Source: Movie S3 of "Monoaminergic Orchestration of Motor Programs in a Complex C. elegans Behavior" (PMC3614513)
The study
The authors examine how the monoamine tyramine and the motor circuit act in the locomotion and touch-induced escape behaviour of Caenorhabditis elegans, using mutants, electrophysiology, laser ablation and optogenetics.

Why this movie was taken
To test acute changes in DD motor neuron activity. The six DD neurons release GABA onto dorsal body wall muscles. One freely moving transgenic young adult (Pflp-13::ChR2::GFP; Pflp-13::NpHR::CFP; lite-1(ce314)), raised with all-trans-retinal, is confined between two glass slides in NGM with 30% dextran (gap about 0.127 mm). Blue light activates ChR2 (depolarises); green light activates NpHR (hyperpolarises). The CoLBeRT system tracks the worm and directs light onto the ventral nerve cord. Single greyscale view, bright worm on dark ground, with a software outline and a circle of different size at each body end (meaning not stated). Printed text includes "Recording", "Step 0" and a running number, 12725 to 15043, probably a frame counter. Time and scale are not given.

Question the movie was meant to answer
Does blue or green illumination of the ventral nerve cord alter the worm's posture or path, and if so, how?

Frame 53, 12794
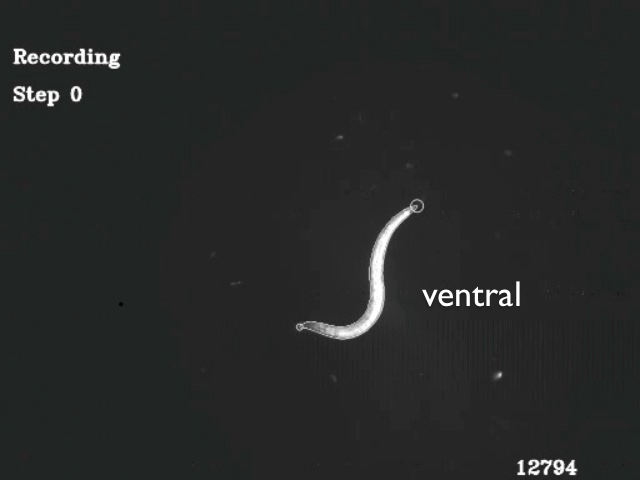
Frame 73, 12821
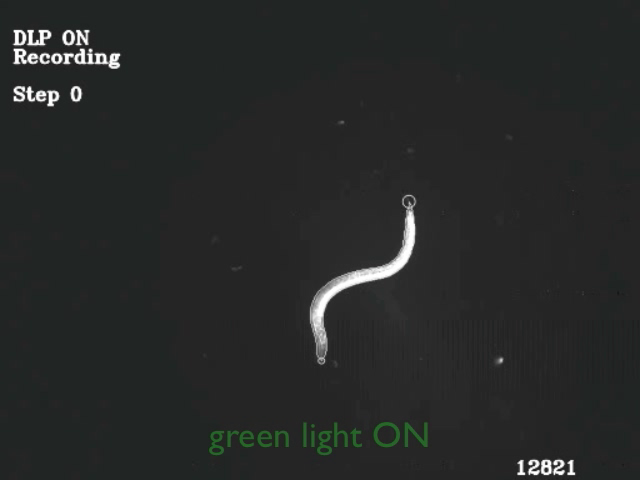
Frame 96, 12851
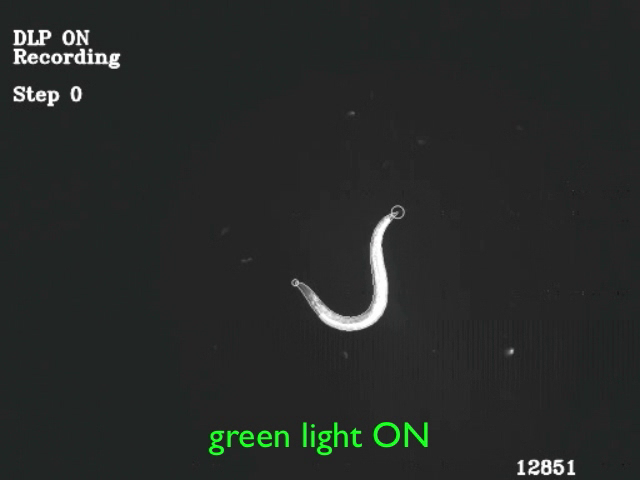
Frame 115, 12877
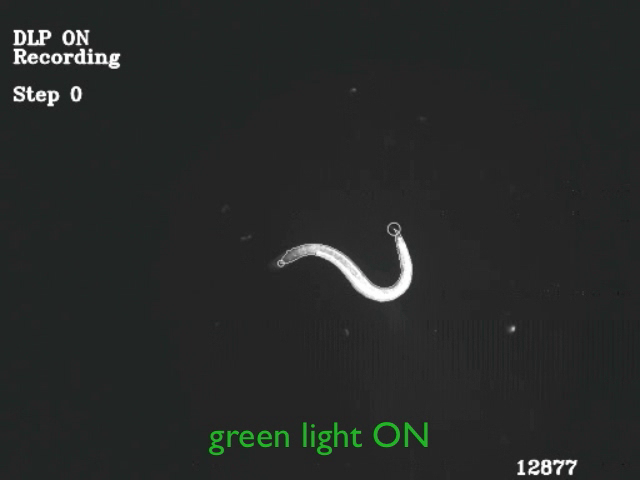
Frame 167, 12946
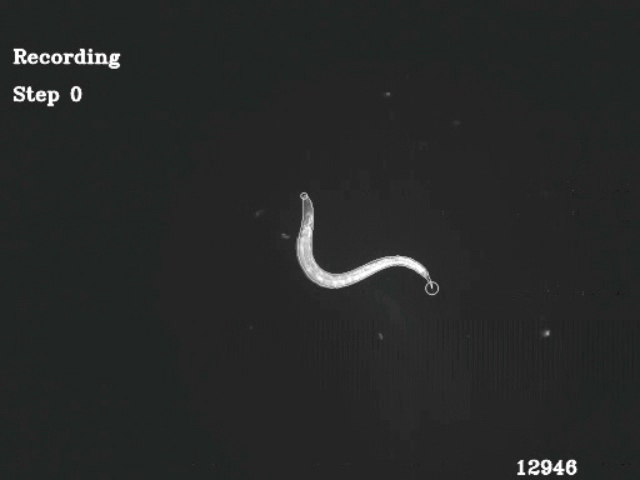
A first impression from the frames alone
Green light coincides with a deep, long dorsal U that redirects the path, without stopping the wave. Seen: a dorsal head swing that starts just after light onset grows into a U of about 160° (about 12859). Mid-body stays dorsal for about 45 counts, against 24 to 28 for neighbouring bends, and the body axis ends about 80° to the dorsal side. Established: DD GABA relaxes dorsal muscle. Inference: loading chloride into the DD cells removes a limit on dorsal bend depth, while cholinergic drive keeps generating the wave. DD neurons would then set bend amplitude and left-right balance for steering, without being needed for rhythm or propagation.

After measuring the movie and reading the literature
Green light makes the worm bend deeply dorsally
In the movie's single green pulse, aimed at nerve cells that relax the worm's back muscles, one bend towards the back grew unusually deep and long and turned the worm by about 70-85 degrees while its body wave kept travelling, which is what the paper itself reports.

The test that would prove cause, matched sham, no-retinal and opsin-free pulses, is not in this movie. It holds one green pulse in one worm, so the count is 1 of 1.

The six DD motor neurons release GABA onto dorsal muscle, so silencing them should let dorsal bends grow. I traced the centreline through both clips. Green light is on from clock 12817 to 12883. A dorsal bend starts in the neck about 10 counts later and reaches 204 degrees near 12860, against 105-127 for the largest other dorsal bends in that clip. At mid-body it lasts 46 counts against 24-32. The body axis ends 68-85 degrees to the labelled dorsal side. The wave keeps travelling.

Several measurements limit the first reading. Peak curvature in the neck is ordinary; the extra depth is mid-to-posterior. After the blue pulse, in the dark, the same worm makes a dorsal bend of 180 degrees lasting 36 counts, with a posterior peak as high as under green. And the rhythm does change: the cycle lengthens to 60-63 counts from 40-50, as it also does around blue, and the green bend travels as fast as pre-light bends but more slowly than later ones. So the wave was not stopped, but an unchanged rhythm is not shown.

The causal case rests on the paper: bending index +0.41 with green only with transgene and retinal, at least 45 animals per condition, controls near zero; 13 DD-ablated worms turn dorsally, as in Movie S1. Loss of dorsal relaxation is the authors' own mechanism, untested in these pixels. That D-type neurons set amplitude without being essential for locomotion, and that silencing GABA motor neurons slows undulation, are also in print.

A side result concerns the record. The Fig 5B stills match movie frames 102 (green) and, less exactly, 308 (blue), unmirrored. The kymographs do not: the blue/ventral panel follows the movie's green event with sign reversed (8 edges, mean error 0.035 s), and the green/dorsal panel follows the movie's blue event, reversed (8 edges, 0.064 s); same-colour, same-sign pairing misses by about 0.4 s (edges by eye). A curvature-sign slip would explain it (inference); pixels cannot say which label is wrong. It changes the latency read from the figure: about 0.25 s in the movie, about 1 s in the figure. It does not touch Fig 5A.

Verdict: a real event, already reported and plotted, with ordinary biology.

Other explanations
1) A spontaneous deep dorsal turn coinciding with light. For: n=1, and the dark bend at 14963-14998 reaches 180 deg and 36 counts, with a posterior peak as high; that bend could itself be a rebound after the blue-evoked ventral loop (untested). Against: population controls near zero. About 9% for this single event.
2) Response to light itself. Against: lite-1 background; non-transgenic and no-retinal controls near zero. About 1%.
3) flp-13-expressing head neurons. The paper raises this and restricts light to the ventral cord. Here neck peak curvature is not raised. About 2%.
4) Wrong movie labels. Fig 5B kymographs conflict with the movie in colour and sign; Fig 5B stills agree with it. Which label is wrong cannot be settled from pixels; if the movie had both colour and side swapped, the rule green-to-dorsal would still hold for the other clip. I could not identify the vulva in the movie frames.

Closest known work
NEAREST: PMC3614513 (source, opened): same strain, pulse and result; all that is left over is the tabulated duration, body position and cycle length of one event, plus the Fig 5B mismatch.
PMC5780042 (passages opened): D-type neurons are needed for normal bend amplitude but not for locomotion itself (citing McIntire 1993), and unc-49 mutants are still capable of posterior rhythm; not DD-specific or acute.
PMC7986531 (passages opened): acute Arch silencing of GABA motor neurons lowers undulation frequency while undulation continues; same direction as the longer cycle seen here, but both D classes.
PMC6173582 (passages opened): AS activation gives a dorsal bias with the wave preserved; different cell class.
PMC6062986 (passages opened): suggests that SER-2 in DD may enhance dorsal contraction and hinder ventral turns; no DD silencing.

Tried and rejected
Anterior excess depth: rejected, neck peak not raised. 'Travel time and rhythm unchanged': withdrawn after; travel equals pre-light edges but is slower than later ones, and the cycle lengthens. Repeated frames: none found. Worm path relative to debris: the spot was found in only 213 frames and jumped between particles, not used. Pixel correlation with the published kymograph: I could not load the figure in scripts, so edges were read by eye; done at one body position only. Two scripts returned no output and were rewritten. Mirrored matches of the Fig 5B stills were worse than direct ones.

